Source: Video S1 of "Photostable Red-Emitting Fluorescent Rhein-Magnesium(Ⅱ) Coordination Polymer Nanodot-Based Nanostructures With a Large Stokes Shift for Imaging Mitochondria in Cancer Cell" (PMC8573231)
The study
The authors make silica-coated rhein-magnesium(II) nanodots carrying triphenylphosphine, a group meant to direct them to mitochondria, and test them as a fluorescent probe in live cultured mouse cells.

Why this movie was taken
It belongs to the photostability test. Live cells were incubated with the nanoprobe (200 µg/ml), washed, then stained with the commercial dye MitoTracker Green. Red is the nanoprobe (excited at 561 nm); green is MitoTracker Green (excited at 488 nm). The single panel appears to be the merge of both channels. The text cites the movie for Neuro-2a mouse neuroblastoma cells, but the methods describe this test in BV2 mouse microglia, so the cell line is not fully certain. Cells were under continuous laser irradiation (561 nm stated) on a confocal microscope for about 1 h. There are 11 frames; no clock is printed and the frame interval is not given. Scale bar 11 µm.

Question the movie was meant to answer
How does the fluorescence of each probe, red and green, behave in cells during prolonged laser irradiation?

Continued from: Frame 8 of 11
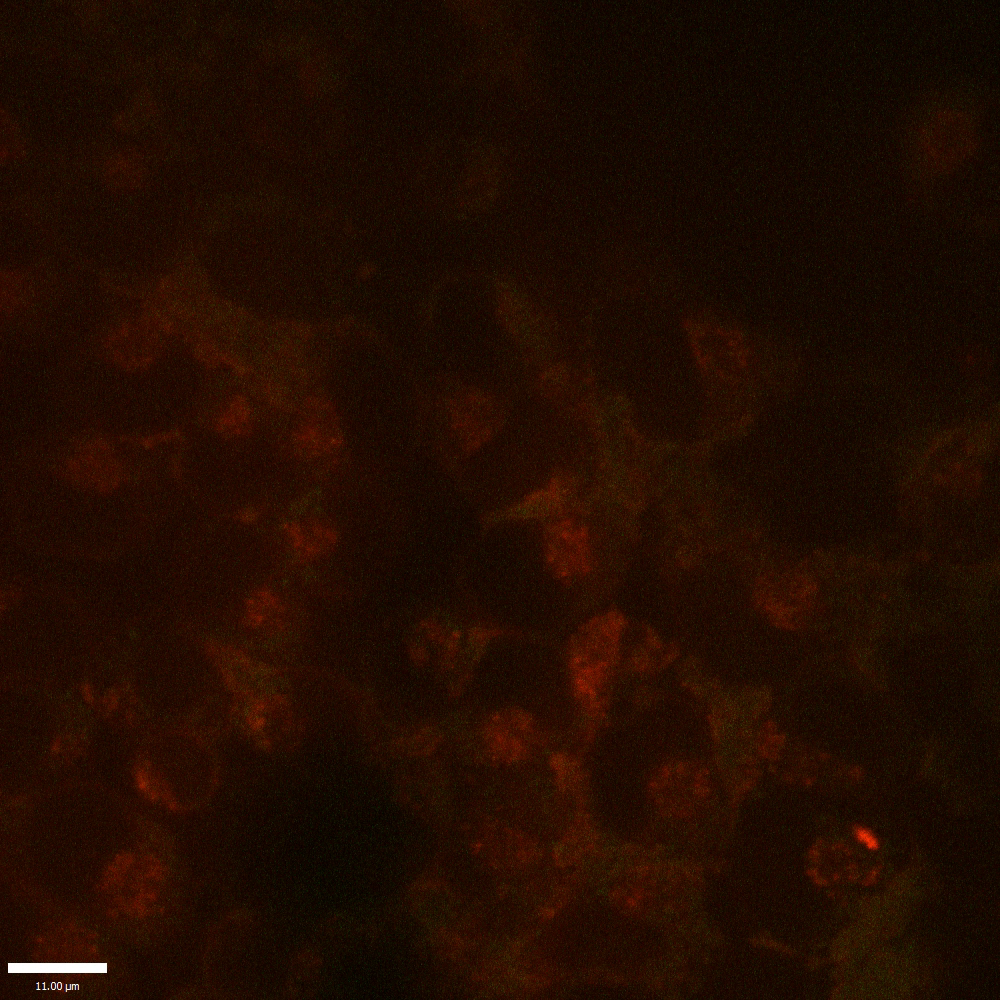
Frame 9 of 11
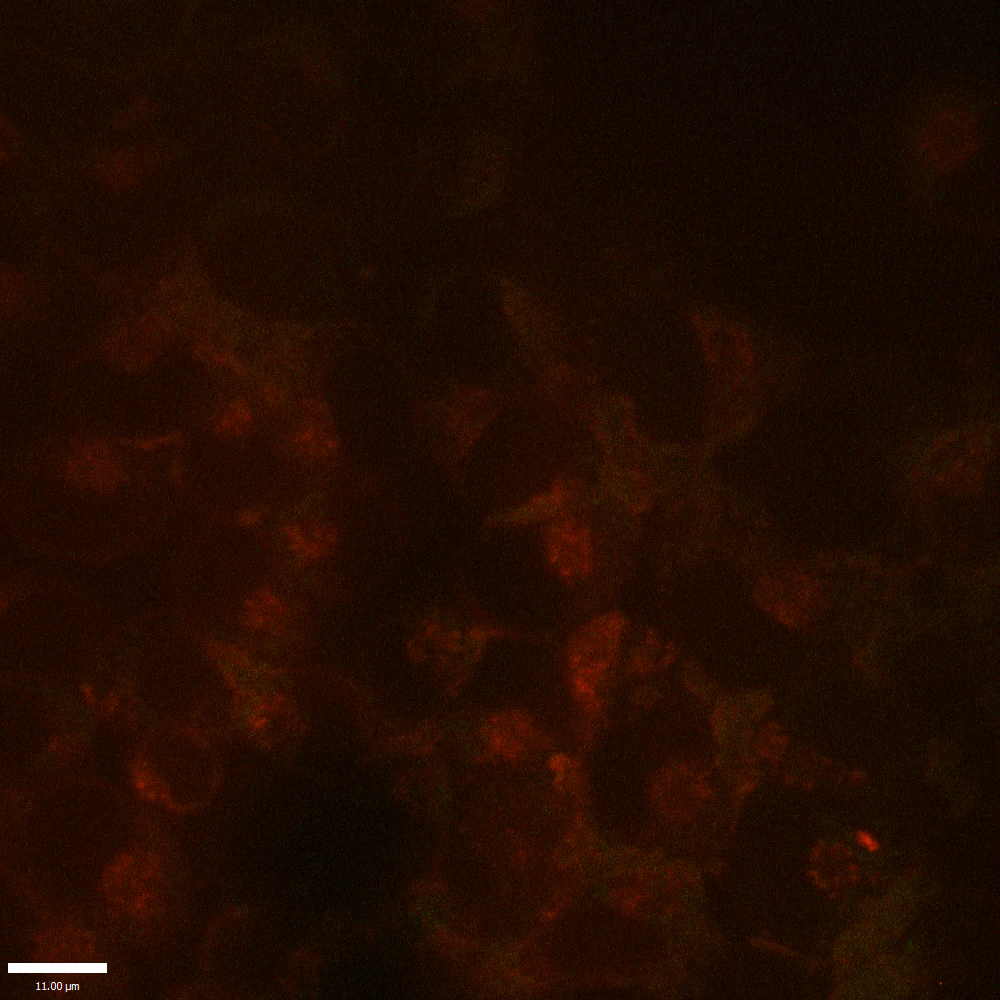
The nanoprobe stays in clusters but fades slightly again in about half of them, while the residual MitoTracker Green haze slips by about a tenth. The compact cell keeps its place and outline yet looks a little dimmer and less granular, which adds modest support for slow bleaching. The large nanoprobe-only deposit has also shrunk and dimmed again. Bleaching cannot be the whole cause, because the crescent and a small knob of probe on a process below the compact cell have become brighter, so focus or local movement is still contributing.

The ring beside the deposit loses a partner rather than tightening. An arc on its far side, the remnant of the smaller nanoprobe-only deposit, drops out, leaving the ring itself at its earlier 5–6 µm width. The remnant has probably left the optical section. One faint cluster below the compact cell has almost gone while its neighbours persist, so it too more likely lost focus than bleached. The crescent's rim is now nearly continuous, consistent with a persistent shell. The probe still shows no general spread into the dark interiors.

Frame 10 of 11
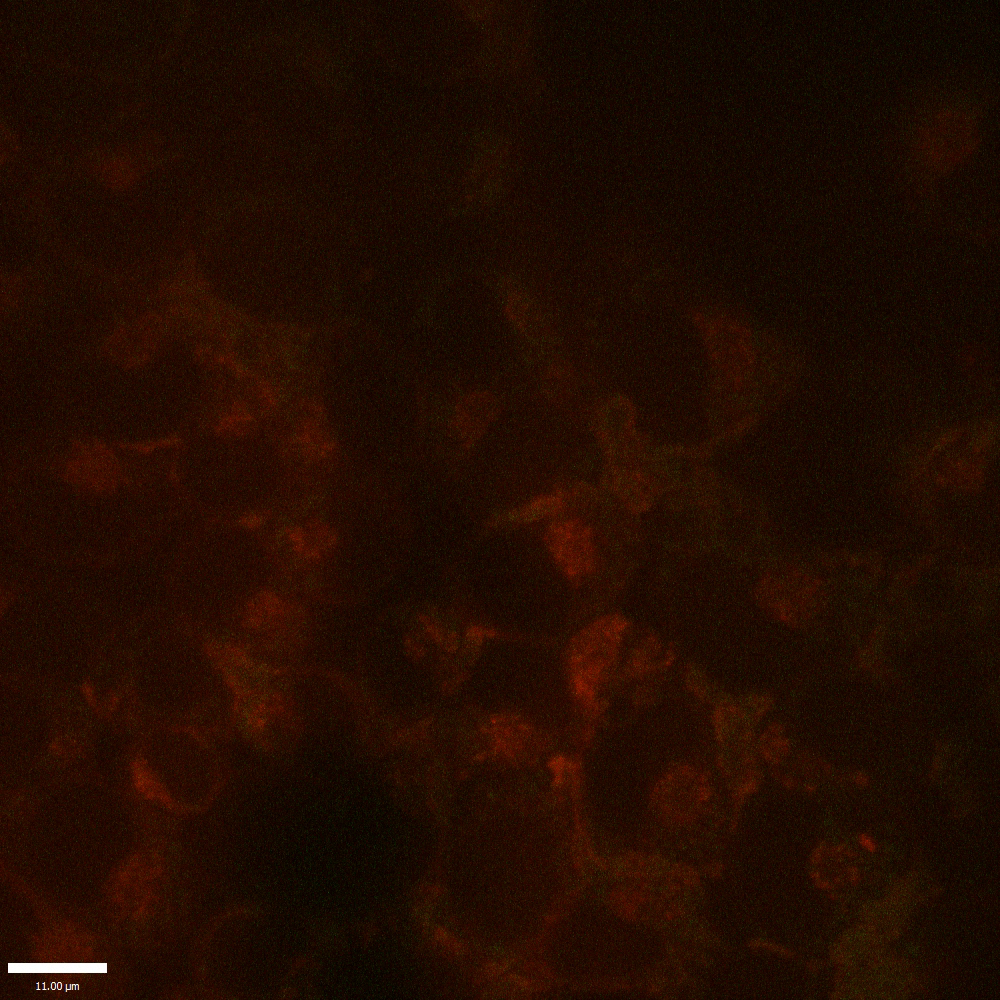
The nanoprobe in the clusters holds about level, some dimming and some brightening, while the residual MitoTracker Green haze fades by roughly an eighth. The compact cell keeps its outline and signal, though its granules smooth out. The large nanoprobe-only deposit shrinks and dims for a third interval running. Because it does so while most clusters hold, a steady focus shift explains its loss better than bleaching.

Focus clearly contributes, because thin cell processes sharpen as several clusters blur. Where the faint cluster below the compact cell disappeared, there is now a smooth, dark oval about 13–16 µm across with a clear edge. The process beside it runs as a continuous strand from the probe-bearing knob between this oval and the neighbouring dark space. Elsewhere the diffuse cell bodies narrow to bridges between round profiles. The section has probably moved from the organelle caps of rounded cells toward the level where the cells meet, though cell swelling or movement could add to this.

The ring beside the deposit keeps its hollow centre, and the crescent's rim persists. The probe still shows no general spread into the dark interiors.

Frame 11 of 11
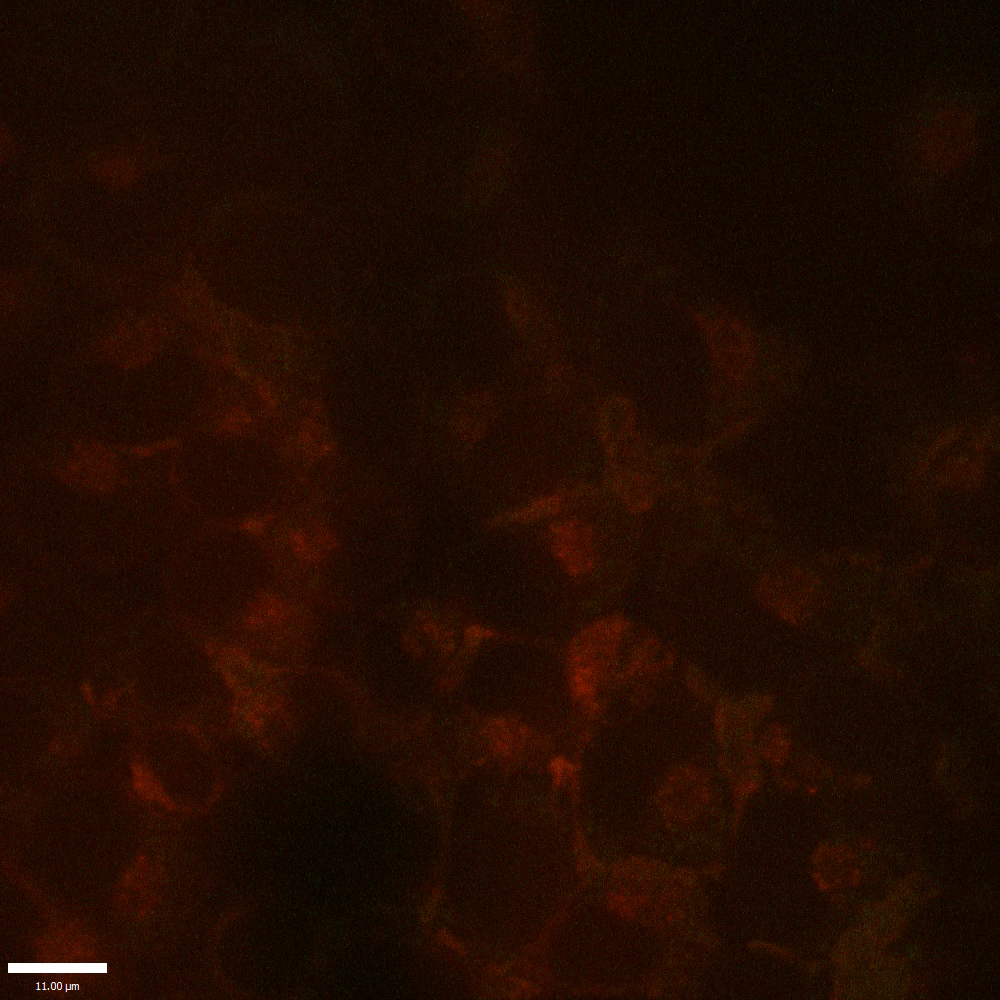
The nanoprobe ends the series dimmer but still visible in clusters, after losing about a tenth of its cluster signal in this last interval, with only a very weak MitoTracker Green haze left. The compact cell keeps its place and outline while dimming slightly, which fits slow photobleaching.

The large nanoprobe-only deposit has almost vanished, while the fainter ring touching it remains. Bleaching alone is unlikely to erase the brighter object first, so it has probably drifted out of the section or detached. Focus is still shifting: a thin process between two dark spaces becomes clearer, while the strand thins just below the knob but sharpens farther along. The crescent and its rim persist, and the smooth round profiles keep their thin outlines.

Overall, MitoTracker Green left the clusters mostly in the first interval and then faded slowly from the diffuse bodies, whereas the nanoprobe declined slowly, so it is the more persistent signal here. Unequal laser doses at the two wavelengths could contribute. The cells show no widespread collapse or probe release, but mitochondrial polarisation remains untested.

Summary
Living mouse cells should draw both dyes toward their negatively charged mitochondrial matrix, although the nanoprobe probably enters by endocytosis and must then escape. In frame 1 both signals share granular clusters, and both also stain some cell bodies diffusely, where MitoTracker Green is relatively stronger. The run lasted about 1 h, so even spacing would put frames about 6 min apart, but no clock confirms this. MitoTracker Green lost about nine tenths of its cluster signal between frames 1 and 2. The diffuse pool lost about half then, and kept fading to about a fifth of its start by frame 11. The nanoprobe in clusters rose by roughly a quarter at frame 2, fell by about a tenth at frame 3, then declined slowly and unevenly to end roughly 10–20% below its start. Focus drifts throughout: granules smooth or vanish while smooth round profiles about 10–16 µm wide gain outlines, as if the section moves through rounded cells. Most of their interiors do not brighten, so general probe release is not evident. Mitochondrial polarisation was never measured.

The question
The cells keep nanoprobe fluorescence much longer than MitoTracker Green fluorescence, so the movie answers the question partly. The compact cell is the best reference because it keeps its outline and position: it loses about four fifths of its MitoTracker signal by frame 2 and nearly all by frame 4, but only about a fifth of its nanoprobe signal by frame 11. The diffuse bodies agree, since MitoTracker fades there while nanoprobe-channel signal stays within about a quarter of its start, which focus cannot explain. Autofluorescence could support part of that steady signal. Photobleaching is the likeliest cause. Light-induced depolarisation could also release MitoTracker, but other work describes it as thiol-bound and comparatively independent of potential [PMC12213397, PMC11853634], and the diffuse stain did not rise as the clusters lost dye. Focus drift, unknown laser doses at each wavelength and no unirradiated control prevent a true bleaching rate. The nanoprobe is more persistent here, not unbleachable.

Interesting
1. The nanoprobe brightened in almost all clusters just as MitoTracker fell. Granules also became crisper and the compact cell did not gain, which favours focus; relief from self-quenching or continued redistribution remain possible. Confidence is high that it brightened, low on cause. Test cells carrying nanoprobe alone, using z-stacks and fluorescence lifetime imaging.

2. The knob below the compact cell and the crescent gained nanoprobe signal late, as granules elsewhere smoothed. Probe might leave damaged organelles and collect there, but the drifting section is the simpler explanation. Confidence in redistribution is low. Test with z-stacks over time, a potential dye such as TMRM, and single-stain and dark controls.

3. Smooth round profiles emerged with thin outlines from about frame 5. They could be rounded cells or nuclei entering the section, or swelling from light damage. The crescent's space kept its width of about 10 µm, which favours sectioning. Confidence is moderate. Test with transmitted light, a nuclear dye, a viability dye and LysoTracker, which would also check whether the granules are endosomes.

